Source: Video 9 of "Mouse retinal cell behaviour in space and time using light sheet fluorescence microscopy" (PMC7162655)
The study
The authors test light-sheet fluorescence microscopy for static 3D and live imaging of the mouse eye, mainly retinal blood vessels, in normal development and in disease models.

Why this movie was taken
It is one of three example tracks (Videos 7 to 9) made to test whether structures inside cells can be followed live. The tissue is an uncleared retina from a Lifeact-EGFP mouse at postnatal day 4/5, dissected, cut into quarters, mounted in low-melting agarose and kept at 37 °C. Lifeact-EGFP labels filamentous actin, shown here in greyscale (brighter means more signal). The authors studied actin-rich bundles in endothelial cell bodies at the sprouting vascular front. The magenta circle and line are overlays from manual tracking in Fiji/ImageJ: the circle marks the tracked bundle and the line its path. It is a single, small, heavily magnified crop. Live images were generally shown as maximum projections, corrected for drift and background. Imaging was one frame per minute for 40 min; the file repeats frames. No clock or scale bar is visible.

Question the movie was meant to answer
Can a single actin-rich bundle be followed over time in living retina, and what does its position do?

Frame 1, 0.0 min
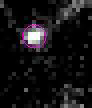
An endothelial cell at the sprouting vascular front of a neonatal retina concentrates filamentous actin in one compact focus, the bundle being tracked. At postnatal day 4/5, mouse retinal vessels are known to be still spreading from the optic nerve toward the periphery, with tip cells following VEGF from astrocytes and stalk cells lengthening the sprout behind them. Actin drives this work: polymerisation extends filopodia and lamellipodia, while myosin pulling on crosslinked filaments moves the cell body and remodels junctions. In retinas of this mouse line the reporter is largely endothelial; it marks cortical actin, filopodia and stress-fibre-like bundles in tip cells and junctional cables in stalk cells (PMC3480364). Lifeact-EGFP reports local F-actin density, not whether filaments are growing, sliding or contracting.

The experiment asks whether one bundle keeps its identity from minute to minute, and whether it stays anchored or travels. The bundle stands far above its surroundings, but it is not alone: a weaker actin strand runs straight away from one flank, its near end fading into the bundle's edge. This is probably a cable or cell border that meets the bundle, although no junction is labelled. Patchier signal lies farther off on the opposite flank. The cell's outline cannot be made out, so the bundle cannot be placed relative to the nucleus or leading edge, and a projection hides movement in depth. No path has accumulated yet, so this is the reference position.

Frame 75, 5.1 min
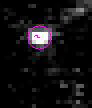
The bundle keeps its identity over these five minutes and is not rigidly fixed. The single F-actin focus never splits or fades, while its centre shifts by about half its starting width, on a short, kinked path that first bends sideways and then runs mostly in one direction. Individual kinks are small enough to be tracking error; the net shift is more convincing.

The actin strand on the bundle's flank does not stay put either. Across its own axis, the only direction in which a straight strand can show motion, it moves the same way as the bundle and about two-thirds as far. The bundle is therefore probably being carried together with neighbouring actin, by movement of the cell or vessel, by cortical flow, or by drift left after correction, rather than sliding through a fixed cytoskeleton.

Actin in stress fibres of cultured cells is replaced with a time constant of about five minutes (PMC9639824), so persistence over this interval need not mean unusually stable filaments; crosslinking or balanced assembly and loss could both maintain it. The bright core covers a somewhat larger area now, but its outline varies between time points and the signal is saturated, so I would not infer added actin.

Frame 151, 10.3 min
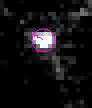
The bundle creeps on as a single F-actin focus in the direction it had already taken, its path now turning slightly. Most of the displacement comes early and after about 8.6 min, with little movement between. The total is only about a quarter of the bundle's width, so this slow-then-faster rhythm could be tracking error.

By the end, signal has gained ground on the leading side while the trailing edge has dimmed, so the focus has shifted rather than simply grown. The strand on its flank shifts across its axis by about as much as the bundle does in that direction, which again points to movement shared by the surrounding actin. Carriage with the cell, cortical flow or residual drift fits this better than filament assembly in front of the bundle balanced by disassembly behind it, because that would not move the strand.

Actin also appears to gather on the leading side. Scattered faint signal there gives way, from about 6 to 10 min, to a narrow strand that by 10.3 min runs up to the bundle's edge. Filaments may be bundling into a cable under tension, or an existing cable may be coming into the projected depth; whether it joins the bundle is unresolved.

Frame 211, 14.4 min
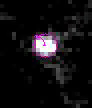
The bundle makes a short move and then pauses, still as one F-actin focus. Between 10.3 and about 12.3 min its centre advances by roughly a third of its width as its path curves further. It then only jitters, within tracking error. The bright core shifts the same way, with signal lost on the trailing side and no lasting split, so the bundle is relocating.

The surrounding actin moves with it. The strand ahead shifts in the same direction by about as much as the bundle, most of it by 11.6 min, and the strand on the flank shifts at least as far across its axis while it dims. Two strands of different orientation moving in step with the bundle make a shared carrier the likeliest explanation: the cell or vessel as a whole, a cortical network in which the bundle is embedded, or uncorrected drift. The gap to the strand ahead does not close, so the bundle is not being drawn along that strand.

If the motion is cellular, intermittent myosin pulling against adhesions could give such a move and pause, but neither is labelled here.

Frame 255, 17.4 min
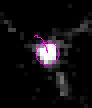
The bundle leaves its pause and travels steadily, still as one F-actin focus. Its centre advances about two native pixels in three minutes, 0.6 to 0.8 pixel each minute along a nearly straight path, its most sustained move so far. The bright core moves too, losing signal behind and gaining it ahead while changing from wider-than-long to roughly square. It is therefore relocating and perhaps changing shape, although saturation hides any internal rearrangement.

The faint strand ahead keeps its distance, its near end receding by about two pixels, and the strands on the other two sides seem to shift the same way. This favours displacement of the whole cell or vessel, or residual drift, over the bundle sliding through a stationary cytoskeleton.

By 17.4 min three faint strands lie around the bundle in a rough Y. It might sit where cell borders or cortical cables meet, which would explain shared motion under tension, but continuity is unresolved and no junction is labelled.

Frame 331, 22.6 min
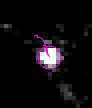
The bundle slows after its steady run and goes back to creeping and pausing, still as one F-actin focus. Its centre gains only about a quarter of its width in five minutes, roughly a third of its previous pace. It first slips back slightly, near 18.5 min, recovers by about 19.5 min and then creeps on with a slight sideways turn near 21.5 min; each of these steps is near tracking error. The bright core moves by the same net amount while keeping nearly the same size, so the bundle is relocating rather than growing.

The actin around it now stops moving as one piece. The strand ahead advances nearly twice as far as the bundle, and the gap between them widens by about half. Spots on the trailing strand stay where they were, and the flank strand barely shifts while it fades. A uniform drift cannot do this, so part of the motion is probably real deformation: the network or cell may be stretching along the direction of travel, with its front moving on and its rear held. Filament loss at the near end of the strand ahead, and fading of the rear strands, could mimic some of this, because the strands are dim and the Y breaks into scattered spots.

Uneven pulling by myosin against adhesions would fit both the stop-and-go motion and the stretching, but neither is labelled.

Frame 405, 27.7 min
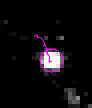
The bundle keeps creeping ahead, then turns sideways, still as one F-actin focus. Its centre advances by about a third of its width along a nearly straight path, fastest between 25.1 and 26.0 min, then steps aside and slightly back by 27.7 min. The core bulges at its leading edge around 24 to 26 min, then returns to a compact square. Filaments may be gained and lost at its margins, but saturation could make small brightness changes look like reshaping.

The uneven motion of the surrounding actin continues. The strand ahead, though its outline flickers, ends the interval farther on and keeps the wider gap it had opened. The remaining faint spots on the trailing side hold still or sit slightly farther back, opposite to the bundle's advance. If they are the same structures throughout, uniform drift cannot explain the motion, and uneven stretching of the cell or local actomyosin flow becomes more likely. The spots are few and close to the background, so this is suggestive only. The final turn is a single step, within tracking error.

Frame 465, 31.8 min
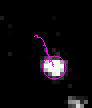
The bundle resumes its forward course, still as one F-actin focus, so the sideways turn at 27.7 min was a brief deviation rather than a lasting change of direction. The bundle and its tracking circle advance about half the bundle's width in four minutes along a slanted path, with the largest step at the end, by 31.8 min. Its trailing margin dims by 31.1 min before dropping out, while the middle widens and the front narrows. This fits relocation with filament exchange at the margins, although saturation makes the shape change uncertain.

The strand ahead moves on by about as much as the core, so the gap between them is preserved rather than widening further. That fits a shared carrier again, such as cortical flow, cell-body movement or residual drift. The strand ahead is also at least as bright as before, while the trailing and flank strands have dropped to scattered specks, so the loss of faint actin is selective. Specks behind appear slightly farther back, which would argue against uniform drift, but they flicker too much to be identified securely.

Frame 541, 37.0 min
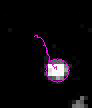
The bundle keeps creeping in its overall direction, with another brief sideways step, still as one F-actin focus. Its centre gains only about one native pixel in five minutes: half a pixel forward by 33.5 min, a stall, a sideways step at 35.3 min, another stall, then a forward step by 37.0 min. Each step is within tracking error, but the net shift extends the earlier course, so the sideways turn again does not redirect it.

The saturated core varies, narrowing at 33.5 min and recovering by 34.4 min. By 37.0 min its trailing row has dimmed, while signal at the leading margins has risen without saturating. This fits relocation, whether the bundle is carried by actomyosin flow or its filaments turn over at the margins. The core's smaller size now could mean filament loss, but straddling pixels or a slight depth change would look similar.

The strand ahead changes shape and brightness too much between time points to show whether it moves with the bundle, so shared cell movement or residual drift remains unresolved.

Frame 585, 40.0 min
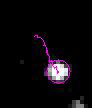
The bundle creeps on, then slips partly back, ending the recording still as one F-actin focus. Its centre advances by less than a fifth of its width by 39.0 min and returns more than half of that by 40.0 min, a single step within tracking error. Its margins brighten and fade alternately, and the trailing margin that dims at 39.0 min is partly restored at 40.0 min, so reshaping is not established.

The strand ahead is still clearly present but is running out of the imaged field, so its apparent shrinkage says little about its filaments, and it can no longer separate shared cell movement from residual drift. The other strands can no longer be seen.

Over 40 min, one bundle has therefore been followed along a curved, stop-and-go path, ending nearly three of its own widths from where it began. Its persistence and its displacement in the image are well supported; individual steps are not. Much of the displacement need not be movement through the cytoskeleton, because for about the first 17 min the strands around it moved with it. Movement of the cell or vessel, cortical flow and residual drift remain possible, with filament turnover perhaps reshaping the margins; separating them would need a membrane or junction marker, fixed landmarks and photobleaching of the actin.

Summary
An endothelial cell at the sprouting front concentrates filamentous actin in a bundle that persists through all 40 min. Lifeact-EGFP shows one focus without lasting splitting or disappearance. Actin in stress fibres of cultured cells is replaced with a time constant of about five minutes (PMC9639824), so the bundle has probably outlasted many of its own filaments, through crosslinking or balanced assembly and loss. It is already bright at the start and still bright at the end, so its full lifetime is unknown.

The bundle lies where fainter actin strands converge in a rough Y. It moves gradually, at an uneven pace: about two-thirds of its width by 10.3 min, first sideways and then along a curve, then a short move, a pause to about 14.4 min and its fastest sustained run, half its width in three minutes, until 17.4 min. It then creeps and stalls, and ends nearly three of its own widths from its origin. Brief sideways or backward steps do not redirect it. Until about 17 min the surrounding strands shift with it, in the same direction and by similar amounts, so it is probably carried with its surroundings by movement of the cell, vessel or cortex, or by residual drift. After that the strand ahead moves on faster and the rear strands lag while fading, which suggests local stretching.

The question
Yes, one actin-rich bundle can be followed, but the movie only partly answers what its movement means. The frames at 0.0, 10.3, 22.6, 31.8 and 40.0 min show one isolated focus at successive positions, consistent with continuous identity, and its net shift is well above tracking error. Individual pauses, kinks and reversals are mostly too small to trust. The matching shift of neighbouring actin means that the track largely reports movement of a whole patch of tissue or cell, at least early on. The frames cannot place the bundle relative to the nucleus, junctions or leading edge. There is no scale bar, so speed has no physical unit, and projection hides depth. One track cannot represent all bundles: in the companion tracks, a short-lived bundle was followed for 7 min, and a longer-lived one starts dim, brightens, and fades again before its 30 min end.

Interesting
First, the bundle and the strands around it travel together for about 17 min. The bundle may be a node in a connected network, for instance where cell borders or cortical cables meet. I am fairly confident of the shared motion, but not of its cause, since residual drift would look the same. Tracking several bundles and a fixed landmark in one field, with membrane and junction labels, would test it.

Second, this shared motion breaks down later: between about 17 and 25 min the gap to the strand ahead widens by about half while spots on the trailing strand stay put, and the gap then holds. The cell may be stretching along its direction of travel, or the strand ahead may be losing filaments at its near end. My confidence is moderate for the widening and low for the cause, because the strands are dim and flicker. Unprojected stacks, laser cutting between strand and bundle, and myosin inhibition would help.

Third, the trailing and flank strands disappear while the bundle stays saturated and the strand ahead remains bright until it is cut off by the edge of the imaged field. Uniform bleaching alone does not readily explain such selective loss; a change in depth, background correction or real filament loss at the rear could. Confidence is low. Lifeact itself can hinder cofilin and alter stress fibres at high levels in cultured cells (PMC6397297), so the bundle's stability also needs a low-expression control, with unsaturated raw intensities and photobleaching recovery of labelled actin.

